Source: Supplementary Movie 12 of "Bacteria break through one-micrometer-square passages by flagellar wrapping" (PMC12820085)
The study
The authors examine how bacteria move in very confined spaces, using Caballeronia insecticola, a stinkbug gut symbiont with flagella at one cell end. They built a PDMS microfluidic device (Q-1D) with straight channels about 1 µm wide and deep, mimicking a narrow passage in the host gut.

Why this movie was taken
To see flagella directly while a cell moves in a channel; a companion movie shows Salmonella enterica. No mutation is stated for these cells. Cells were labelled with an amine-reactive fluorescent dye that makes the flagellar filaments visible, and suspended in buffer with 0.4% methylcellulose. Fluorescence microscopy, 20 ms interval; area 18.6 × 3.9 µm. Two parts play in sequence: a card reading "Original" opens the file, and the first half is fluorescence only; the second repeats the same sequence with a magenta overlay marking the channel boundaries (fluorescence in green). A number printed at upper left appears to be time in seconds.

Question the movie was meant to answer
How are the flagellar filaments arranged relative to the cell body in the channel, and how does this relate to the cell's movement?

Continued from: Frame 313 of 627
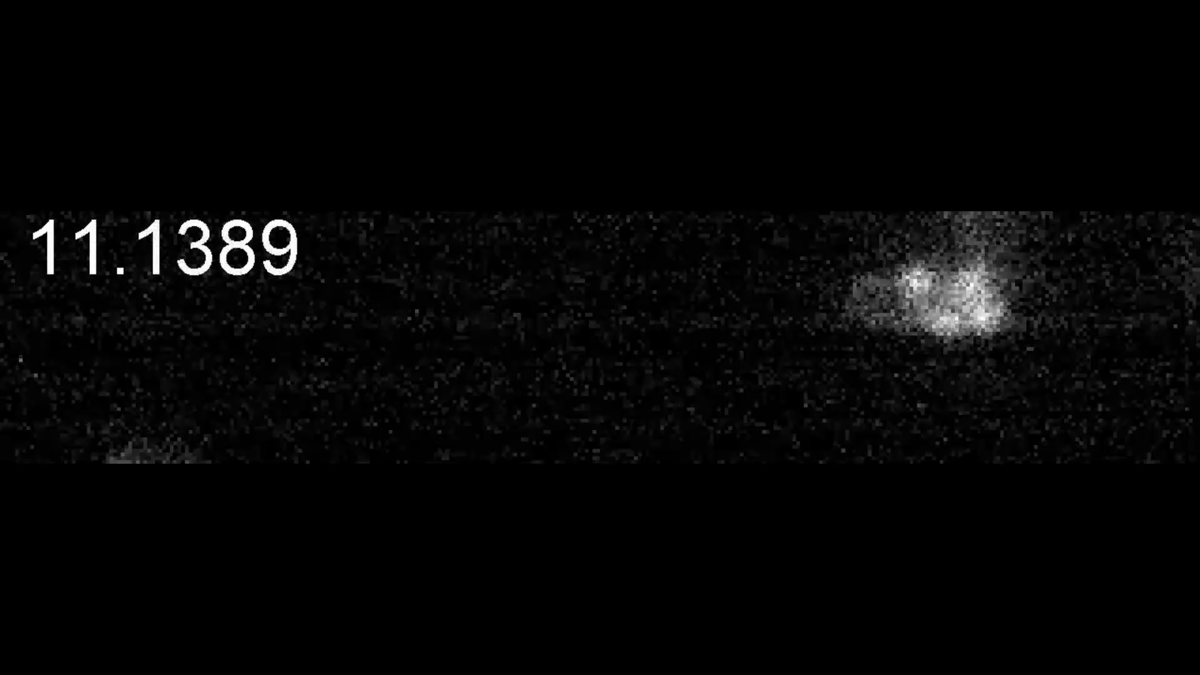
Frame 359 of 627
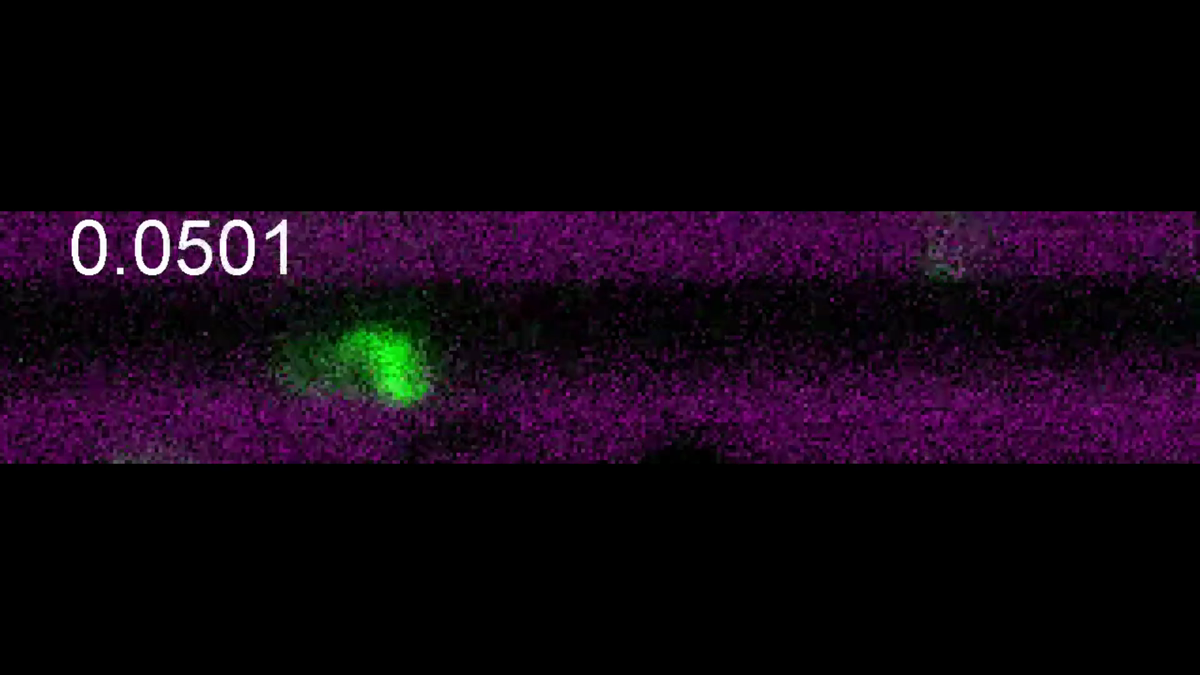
The bacterium has not jumped backward: the clock has reset to 0.05 s and the same run is replaying, now with the channel walls marked. The overlay shows that the cell starts inside a channel, its long axis roughly parallel to the walls. The bright, flagellated front is tilted into the blurred edge of one wall, while free space remains toward the opposite wall. The cell therefore probably starts by swimming along one side rather than filling the passage.

The clear lane is roughly 1.1 to 1.5 µm across, given its soft edges. The label seen at 11.14 s would also fall largely within it, nearer the other wall, so the cell's sideways drift during the run is a crossing from one wall to the other inside the channel. The nearly 2 µm ring, by contrast, is wider than the lane, so either the coil presses against the walls or blur enlarges it. The slanted band at the front still fits filaments crossing the body, but the overlay alone does not prove wrapping.

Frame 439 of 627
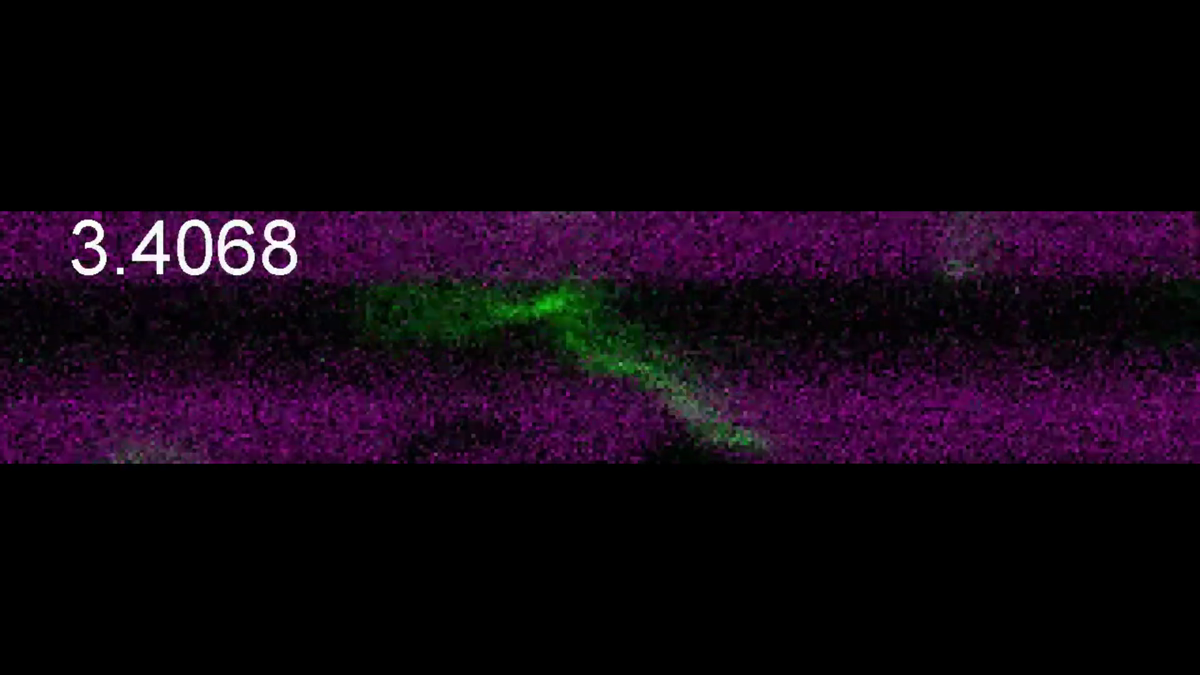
With the walls marked, the bacterium's change of direction proves to be a stepwise unwrapping inside the channel. It runs forward at nearly 2 µm/s with label packed over the flagellated front, then slows as a wavy filament bundle appears there by 1.72 s. Its rear is almost stationary until about 2.3 s, while the bundle reaches further ahead of the dim body. The body then backs up about 1.2 µm by 3.41 s, fastest at the end, with a free bundle roughly 4 µm long trailing from the flagellated pole. Thrust therefore seems to fall as the wrap opens and to return as pushing once the bundle is free, probably after a motor reversal.

The body stays in the channel, but for about half a second, from roughly 2.9 to 3.4 s, the outer part of the bundle sweeps more than 1 µm past the marked wall edge. The filament there is sharp, so blur does not explain its reach, and a misplaced overlay is unlikely because the body keeps to the lane in the same frames. The filaments may slip into a shallow gap beside or under the PDMS wall; a dark, unmarked patch in the wall lies close to where they go and could be such a defect.

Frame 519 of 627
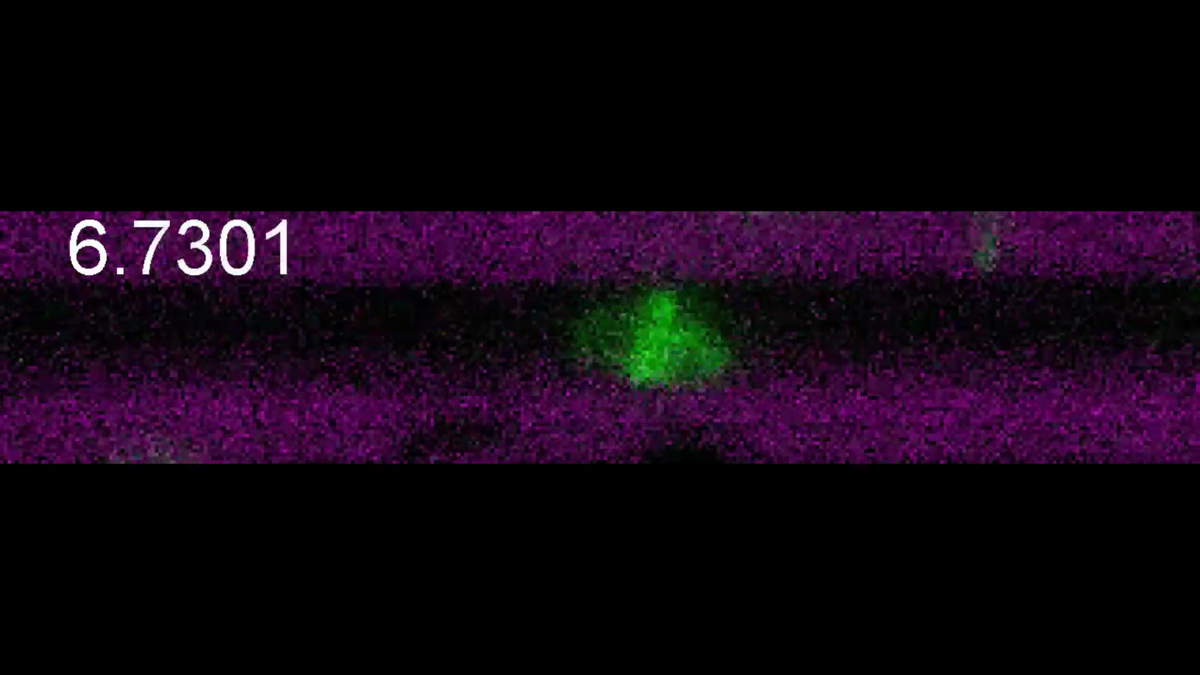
The bacterium gathers its free bundle back around its flagellated end and switches from backing up to running forward. At 3.96 s it is still being pushed backward, at about 1 µm/s, by a trailing wavy bundle some 3.5 µm long. This bundle now lies mostly inside the channel, so its earlier reach past the wall was brief and the filaments were not stuck there. The switch takes only about a quarter of a second: the bundle is still extended at 4.3 s, at 4.46 s it is bent back over the flagellated half with a short tail still free, and by 4.55 s the tail is gone. The retreat ends just as the folding begins. Folding that starts next to the pole and takes up the far end last favours a flip driven from the base, probably by motor reversal.

The cell then advances at a little over 2 µm/s, slowing to about 0.6 µm/s after 6.1 s. The front crosses from one wall to the other, and the gathered filaments, about 1.3 to 1.5 µm across with blur, span nearly the whole clear lane. They probably turn close to the walls, but contact or grip cannot be resolved, and the rear half stays weakly labelled, consistent with a partial wrap.

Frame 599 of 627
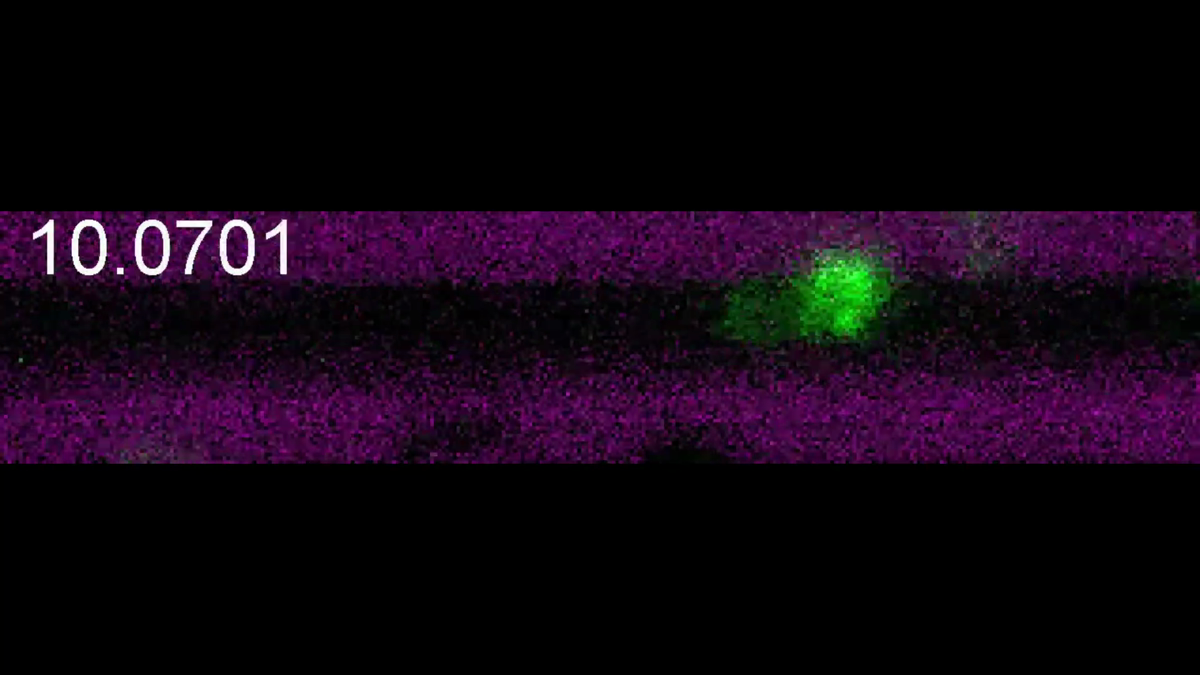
The bacterium stalls and recovers twice inside the channel as its flagellar bundle opens and closes. With the flagellated pole still leading, its rear advances about 2.2 µm in 3.3 s. It makes no progress from about 7.05 to 8.15 s, while the label keeps much the same hooked shape along the cell, as if the filaments were turning slowly or were snagged. By 8.0 s the front hook has opened into a clear loop.

The loop collapses at about 8.2 s and the cell lurches forward by roughly 1.2 µm in half a second or so; part of this gain may be the rear end of the bundle drawing in. It then slows to about 0.3 µm/s while a ring nearly 2 µm across persists at the front from 8.8 to 9.5 s, almost unchanged. Between 9.5 and 9.7 s the ring folds into a dense mass and speed returns to about 1 µm/s. Open, nearly static coils thus coincide with poor progress both times, though which causes which is uncertain.

The overlay adds that the earlier loop and the ring both overlap the same wall edge, and that the ring spans the whole clear lane, while the later compact mass lies across the opposite edge. The loose coil probably meets the walls, which could snag it or add drag, but defocus or an imprecise boundary could exaggerate this. It could be an opened wrap or a coil ahead of the pole.

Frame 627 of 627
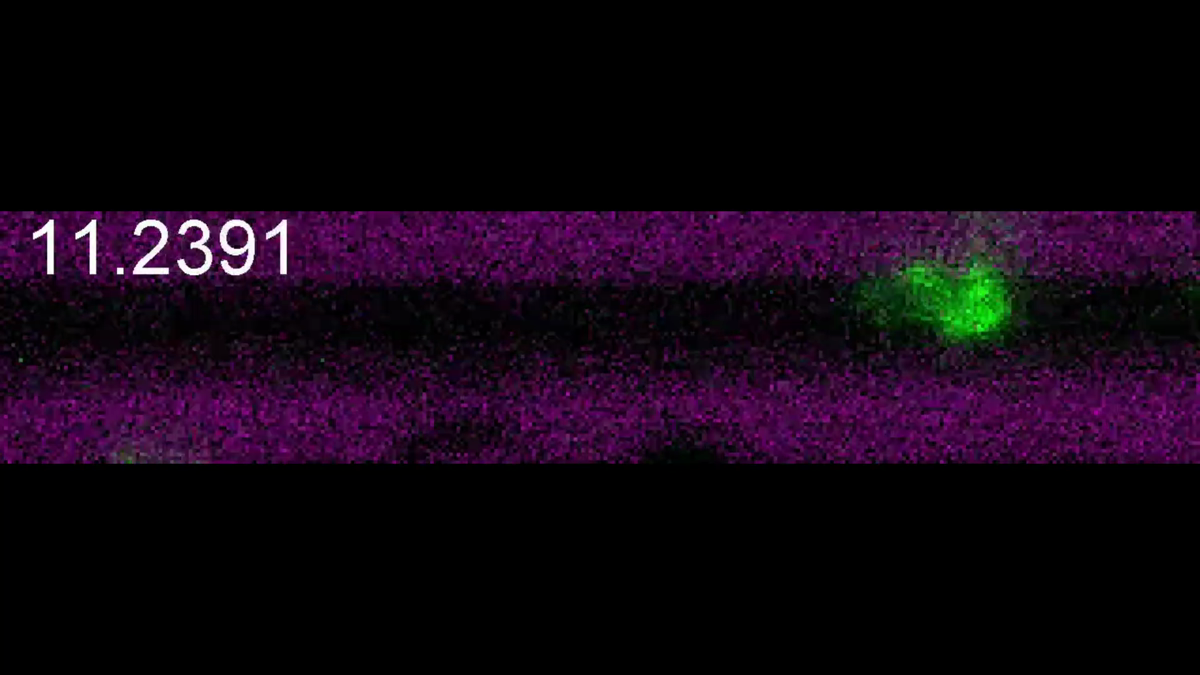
The bacterium ends on a fast forward run with its flagellated pole leading and its filaments gathered close, its body advancing about 2 µm in 1.17 s without a pause or reversal. The walls now show that it makes this run along one side of the channel: the label overlaps that wall's blurred edge, while a narrow lane stays free opposite. Touching both walls therefore seems unnecessary for this speed, although drag or contact at the near wall could still matter.

The label first covers nearly the whole body, draws into a compact mass over the front half by 10.8 s, then opens into two bands, yet progress continues throughout. Label also covered most of the cell during the earlier stall, so wrap length alone probably does not set speed. The pattern here keeps changing, whereas it was nearly static in the stall and the ring phase, so how tightly and fast the bundle turns may matter more.

Overall, this cell goes about one and a half to two times as fast with gathered filaments leading as with a free bundle pushing. Partial wrapping best fits the gathered state, but a coiled leading tuft is not excluded.

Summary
Caballeronia insecticola drives itself with a tuft of flagella at one pole, and this cell changes direction by rearranging that bundle without turning its body around. From 0.05 to about 1.6 s it swims at nearly 2 µm/s with the flagellated pole leading and the labelled filaments gathered over the front half, probably partly wrapped around the body. By 1.7 s the bundle opens and extends from that pole. The cell stalls until about 2.3 s, then backs up at about 1.2 µm/s until roughly 4.2 s, pushed by the now trailing bundle. Between 4.3 and 4.55 s the filaments fold back over the flagellated half, and the cell at once runs forward at a little over 2 µm/s. It slows after about 6 s and stands still from 7.05 to 8.15 s with its filaments in a nearly unchanging hooked loop. It lurches forward as the loop collapses, slows again while a nearly static ring sits at the front from 8.8 to 9.5 s, regathers the bundle and returns to nearly 2 µm/s after 10 s. Motor reversals probably drive the changes of direction, but motor rotation was not seen.

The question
The movie answers this partly. The link between filament arrangement and travel direction is clear for this cell: gathered filaments accompany forward movement with the flagellated pole in front (frames 79, 179, 313, 627), whereas a free bundle trails during backing up (frames 159, 439). Frame 519 covers the return to the gathered state. Forward runs are about one and a half to two times as fast as the retreat. In open fluid, Pseudomonas putida shows the opposite, with wrapped cells slower than pushing ones [PMC5711944], so confinement may favour the gathered mode. Partial wrapping best explains the slanted bands and the zigzag along the body at 10.3 to 10.6 s, but a coiled leading tuft is not excluded. This is one cell shown twice, so the overlay half adds wall positions and not a second example. Another labelled cell of this species in such a channel runs at 7 to 8 µm/s, so this one is slow. Speeds rest on the printed clock, which steps by about 17 ms where 20 ms is stated, so they could be about one sixth lower. Rotation, handedness and wall contact are unresolved.

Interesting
First, the outer part of the free bundle sweeps more than 1 µm past the marked wall from about 2.9 to 3.4 s (frame 439). Filaments may enter a shallow gap or defect beside or under the PDMS, which would make the confinement leaky for flagella. Confidence is moderate: the body keeps to the lane in the same frames, so a shifted overlay is unlikely, but no gap is shown directly. Imaging dyed buffer and filaments in three dimensions would test this.

Second, both slow phases coincide with an open loop at the front that barely changes shape, and movement resumes when the loop collapses. The bundle may be snagged on the walls or its motors nearly stalled. The coincidence is clear in this cell, but the cause is uncertain. In the authors' companion simulation a stiff hook with lower motor torque gives a similar ring at the pole, so weak torque is one possibility. Faster imaging of many cells, in channels of several widths, could show whether opening precedes slowing.

Third, the cell keeps nearly 2 µm/s along one wall with a lane free opposite (frame 627). Contact with both walls therefore seems unnecessary for this speed. Confidence is moderate, given the blurred edges. Measuring speed against wall distance in wider channels would test it.

